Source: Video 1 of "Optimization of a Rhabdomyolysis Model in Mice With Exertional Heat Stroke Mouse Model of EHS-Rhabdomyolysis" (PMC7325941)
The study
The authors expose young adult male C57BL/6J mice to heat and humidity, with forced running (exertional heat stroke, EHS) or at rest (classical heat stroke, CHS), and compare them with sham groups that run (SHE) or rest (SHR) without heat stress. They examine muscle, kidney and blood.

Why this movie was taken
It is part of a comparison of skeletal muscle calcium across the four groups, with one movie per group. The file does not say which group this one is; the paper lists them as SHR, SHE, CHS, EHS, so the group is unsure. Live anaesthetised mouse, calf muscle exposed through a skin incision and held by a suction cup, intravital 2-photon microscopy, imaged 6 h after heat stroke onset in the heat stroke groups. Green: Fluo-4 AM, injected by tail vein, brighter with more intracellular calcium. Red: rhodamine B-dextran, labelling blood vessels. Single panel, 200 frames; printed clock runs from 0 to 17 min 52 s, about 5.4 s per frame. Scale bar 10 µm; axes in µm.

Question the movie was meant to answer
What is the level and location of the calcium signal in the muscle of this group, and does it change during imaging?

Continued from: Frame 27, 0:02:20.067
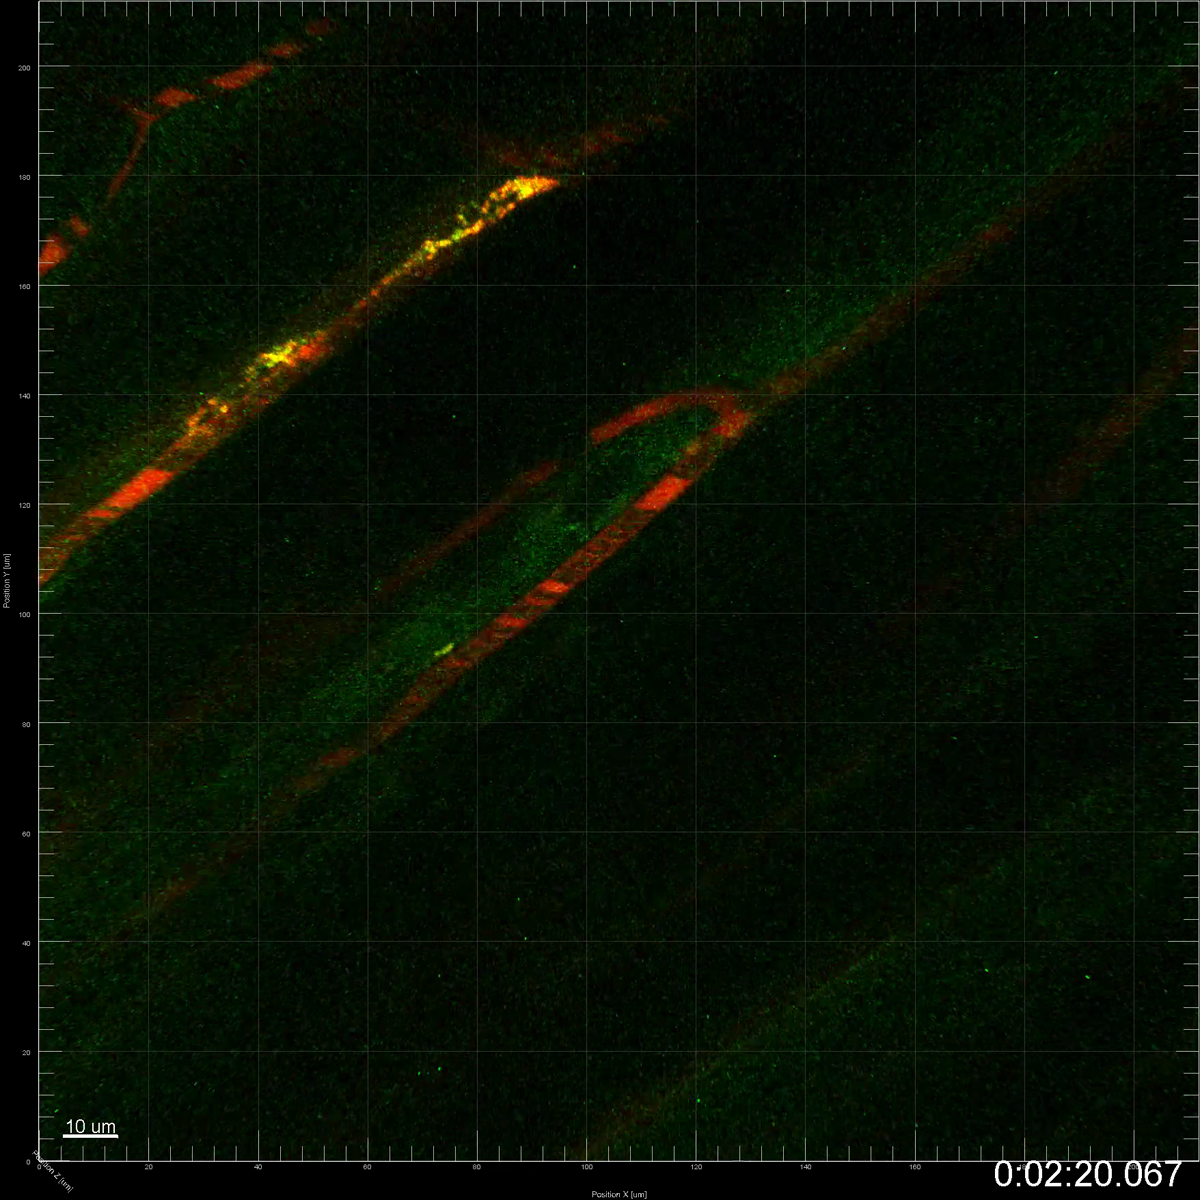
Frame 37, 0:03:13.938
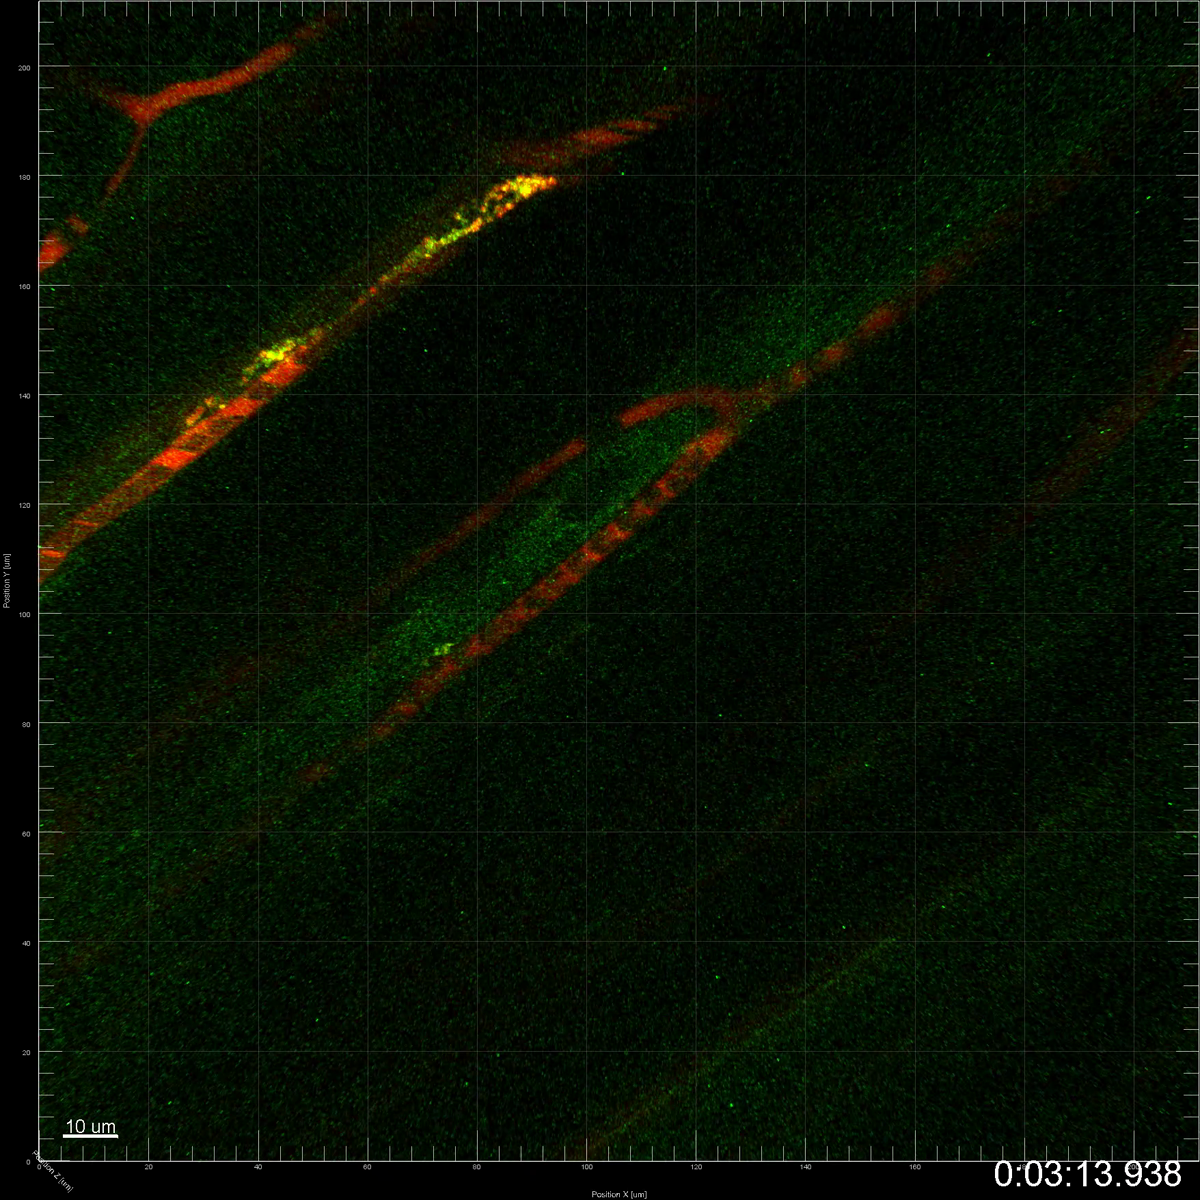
The fibres keep calcium steady. Fluo-4 looks slightly grainier across the whole field, but with no local rise or wave this is more likely detection noise than release.

Blood flow along the main path of the fork has probably slowed. Its stem and lower arm, streaked with thin bands and longer plasma plugs 11 s earlier, now show a train of rounded, micrometre-scale gaps. Slow red cells keep their shape during a scan, whereas fast ones are smeared into stripes; a denser run of cells could contribute. The shared pattern suggests these two segments carry most of the red-cell traffic.

In the upper arm, the gap is found about 14 µm nearer the fork at one scan, moves back out within two, and lingers 35–45 µm along the arm before a gap again lies about 8 µm nearer. Each nearer gap could be a new cell entering from the fork, which fits slow delivery in pushes, or the same cell pushed back; similar cells cannot be told apart at this interval. Either way, net flow is slow.

The branched capillary now holds continuous plasma, probably a passing red-cell-poor stretch, while the edge vessel's segments remain fixed.

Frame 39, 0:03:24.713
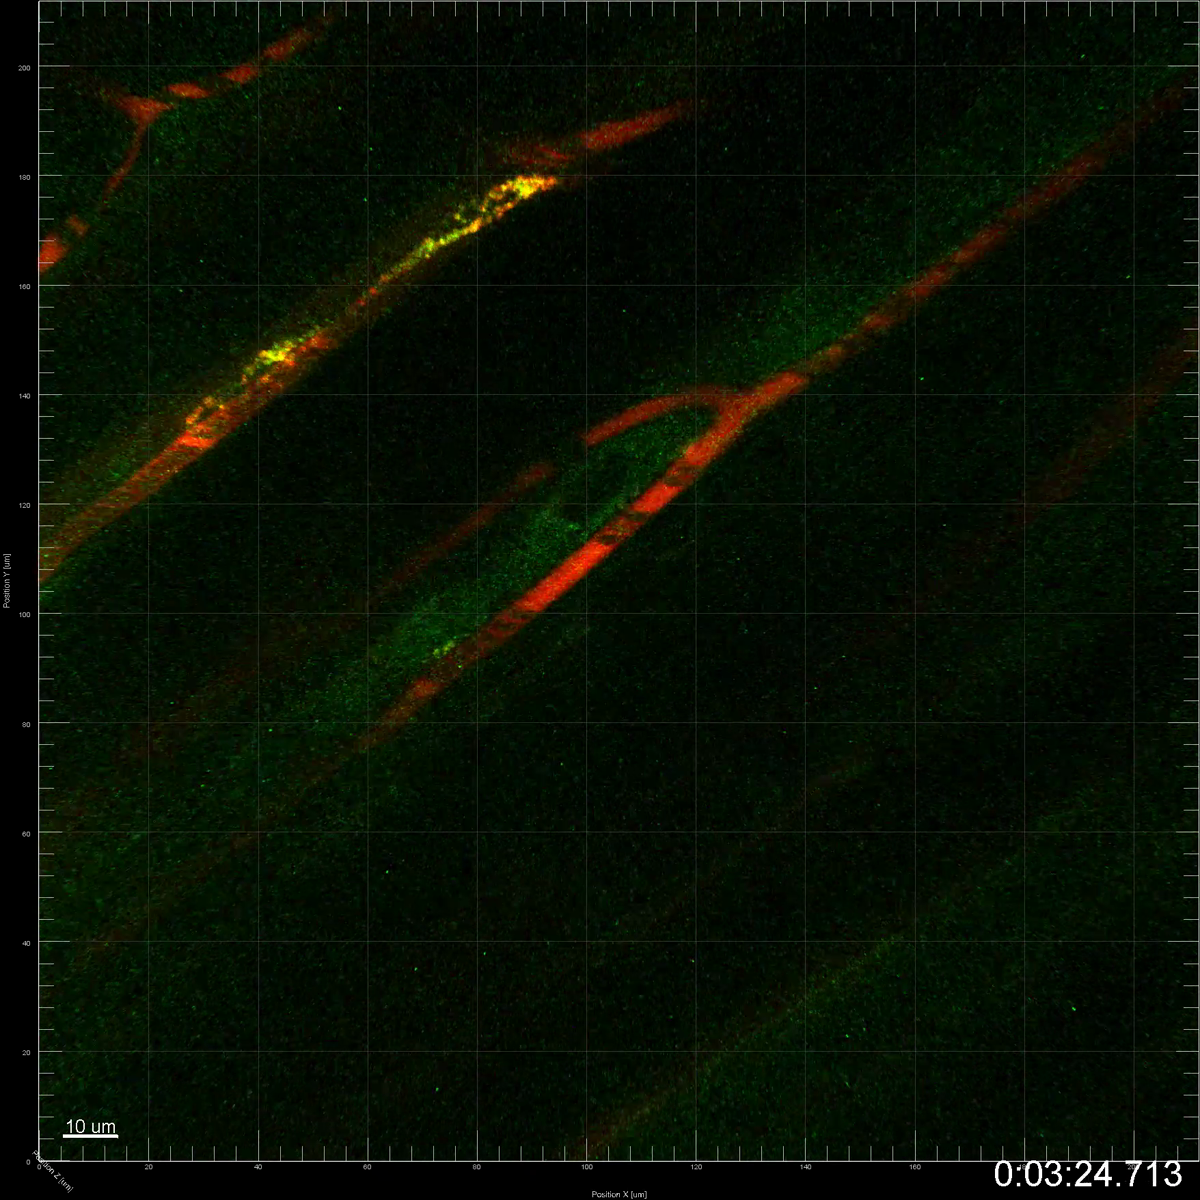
The fibres keep calcium low and steady. The extra graininess of the last note has faded again, which supports detection noise. A dark patch about 10 µm long stands out more clearly in the Fluo-4 haze between the fork's arms. More of the fork's stem and some granules also become visible, so a slight focal shift is likelier than a local calcium drop; the patch could be a nucleus or a poorly loaded region.

Red-cell traffic loosens in the fork's lower arm. The train of rounded gaps first opens around short plasma plugs, then gives way to plasma segments up to nearly 20 µm long separated by slanted bands. Fewer cells, probably moving faster, fit this, so any slowing there was brief.

The upper arm's gap holds for one scan, then shifts about 8 µm away from the fork, still within its earlier rocking range. In the branched capillary, regular gaps replace continuous plasma, so red cells have returned, in single file. The edge vessel's segments stay fixed.

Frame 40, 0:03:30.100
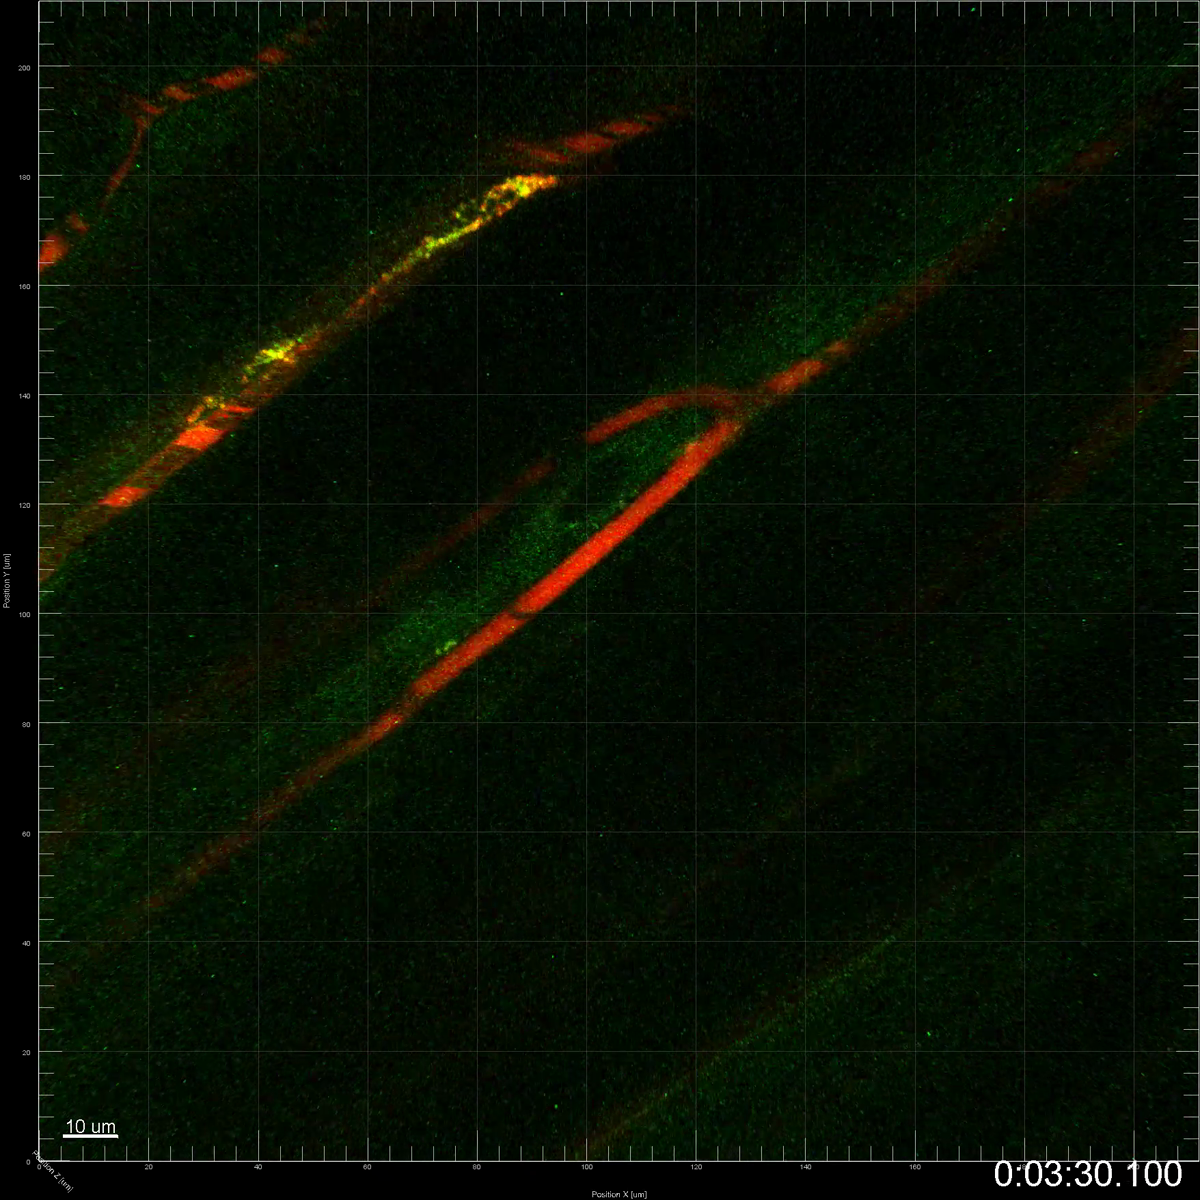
The fork's lower arm empties of nearly all its red cells within one scan. The separate plasma segments and slanted bands give way to a dextran column about 75 µm long, broken by one thin oblique gap, probably a single red cell. Blood moving during the scan can stretch or shorten that apparent length. The stem is dimmer and more broken just beyond the fork, so this is probably one long red-cell-poor stretch in the arm rather than dilution of the whole path. The loosening in the last note has gone further.

The upper arm's gap does not move while its neighbour clears, so the two arms' flows look largely independent. Plasma carries little oxygen, but a gap this brief need not starve the fibres.

The fibres' Fluo-4 haze stays faint and steady. The dark patch between the arms persists, favouring a fixed structure or poor loading over a transient calcium drop. The edge vessel's segments remain fixed.

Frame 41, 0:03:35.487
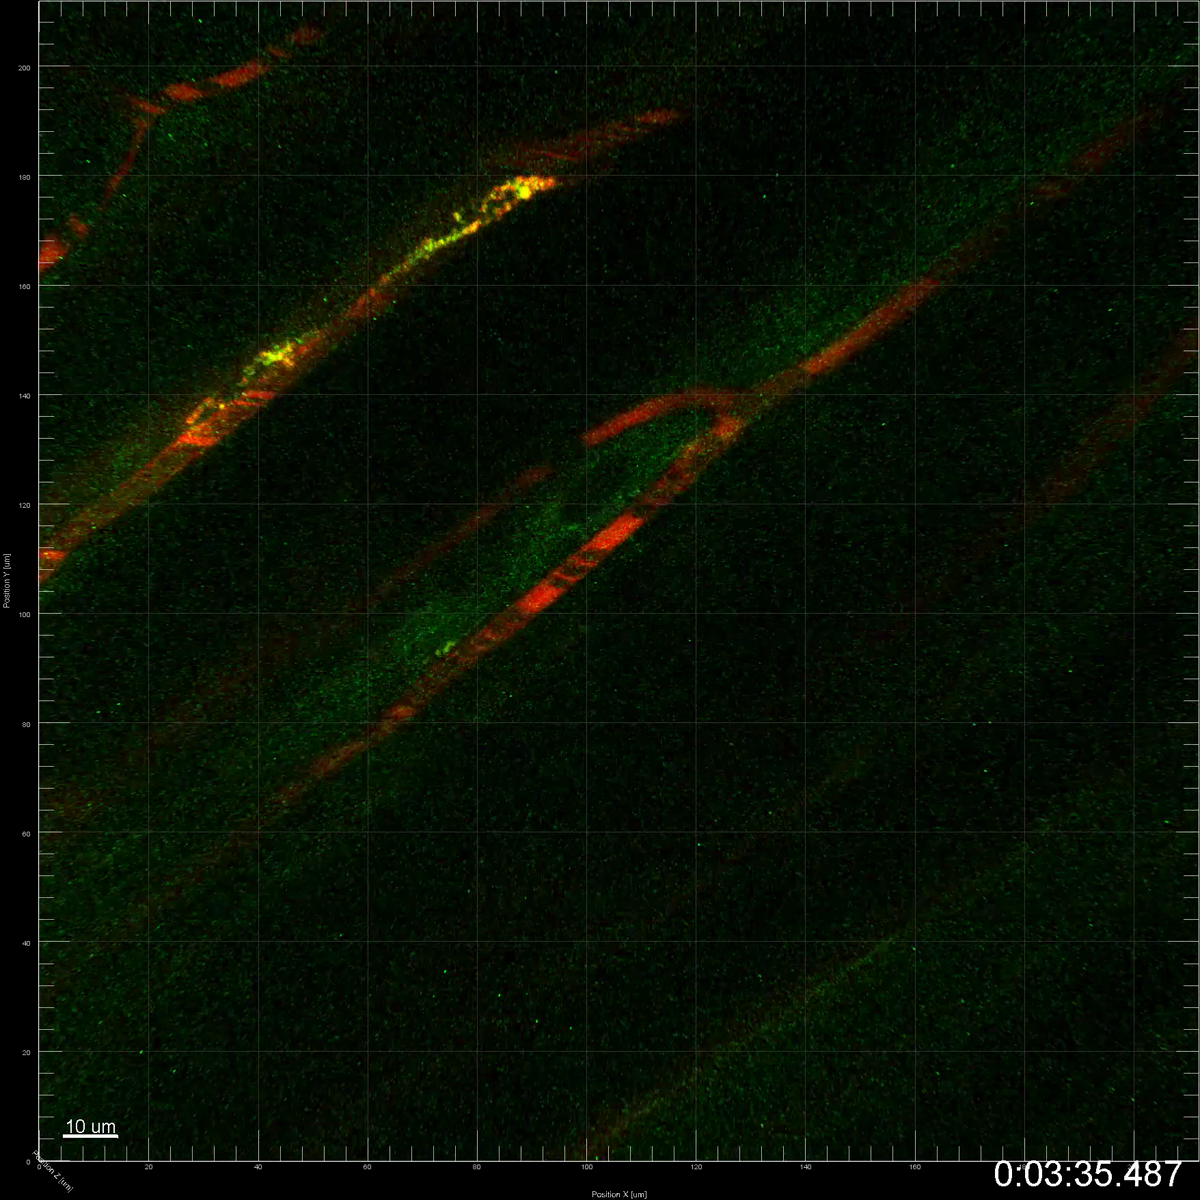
Red cells return to the fork's lower arm within one scan. The long dextran column is replaced by dim, finely banded blood on both sides of two plasma segments, each roughly 10 µm long, with a few thin slanted gaps between them. The red-cell-poor stretch therefore lasted less than about 11 s, which supports reading it as a passing fluctuation in cell supply, too short to suggest lasting oxygen loss. The stem now holds a fairly even plasma column nearly 30 µm long just beyond the fork, so uneven red-cell spacing probably affects the whole main path, though these sparse scans cannot show which way it travels.

The upper arm's gap stays in place through this second swing, strengthening the case that its flow is nearly stopped for now. The edge vessel's segments also remain fixed.

The fibres show no calcium response to these shifts: the Fluo-4 haze and the dark patch between the arms keep their pattern.

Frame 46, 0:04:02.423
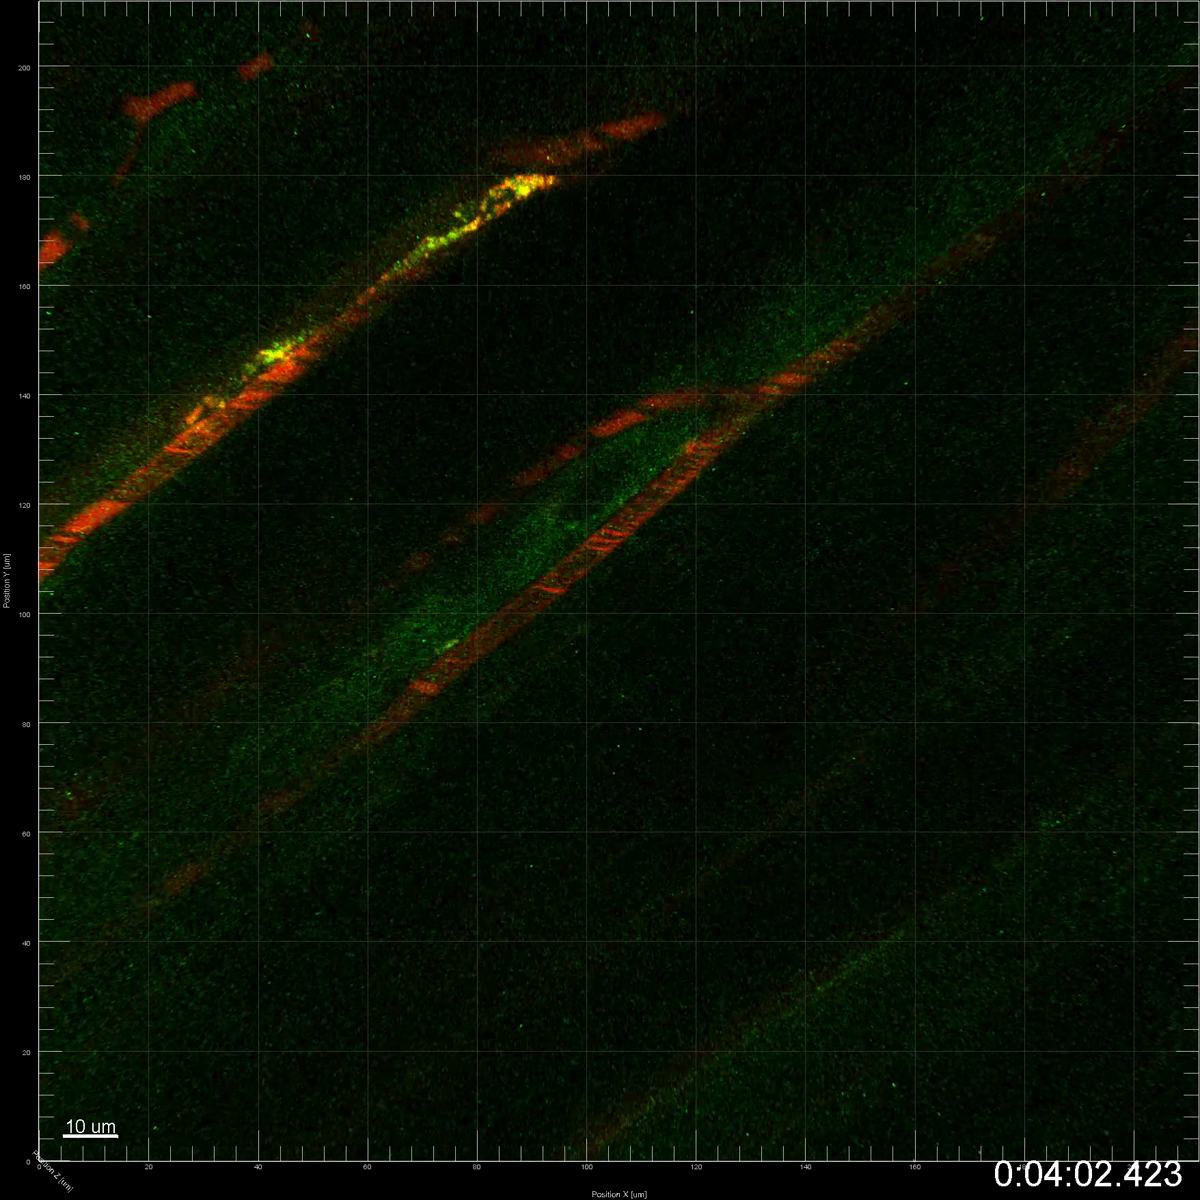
Red cells now enter the fork's upper arm in a series. The single gap holds for two more scans, and by the second another has appeared nearer the fork. The arm then carries a continuous plasma column for two scans. By now several gaps divide the dextran into short segments along more than 40 µm of the vessel. The near-stop has therefore ended, probably because a small pressure shift at the fork sent more cells this way. Sparse scans cannot show their speed, but this arm is not permanently plasma-only.

The branched capillary does the opposite. Its plasma segments, rearranged earlier, have kept nearly the same positions over the last three scans, about 11 s, so flow there has probably paused. The edge vessel's segments also remain fixed, so slow flow in this corner may now involve both vessels.

The fibres' Fluo-4 haze stays faint and in the same strips through these changes, with no sign of sustained calcium release.

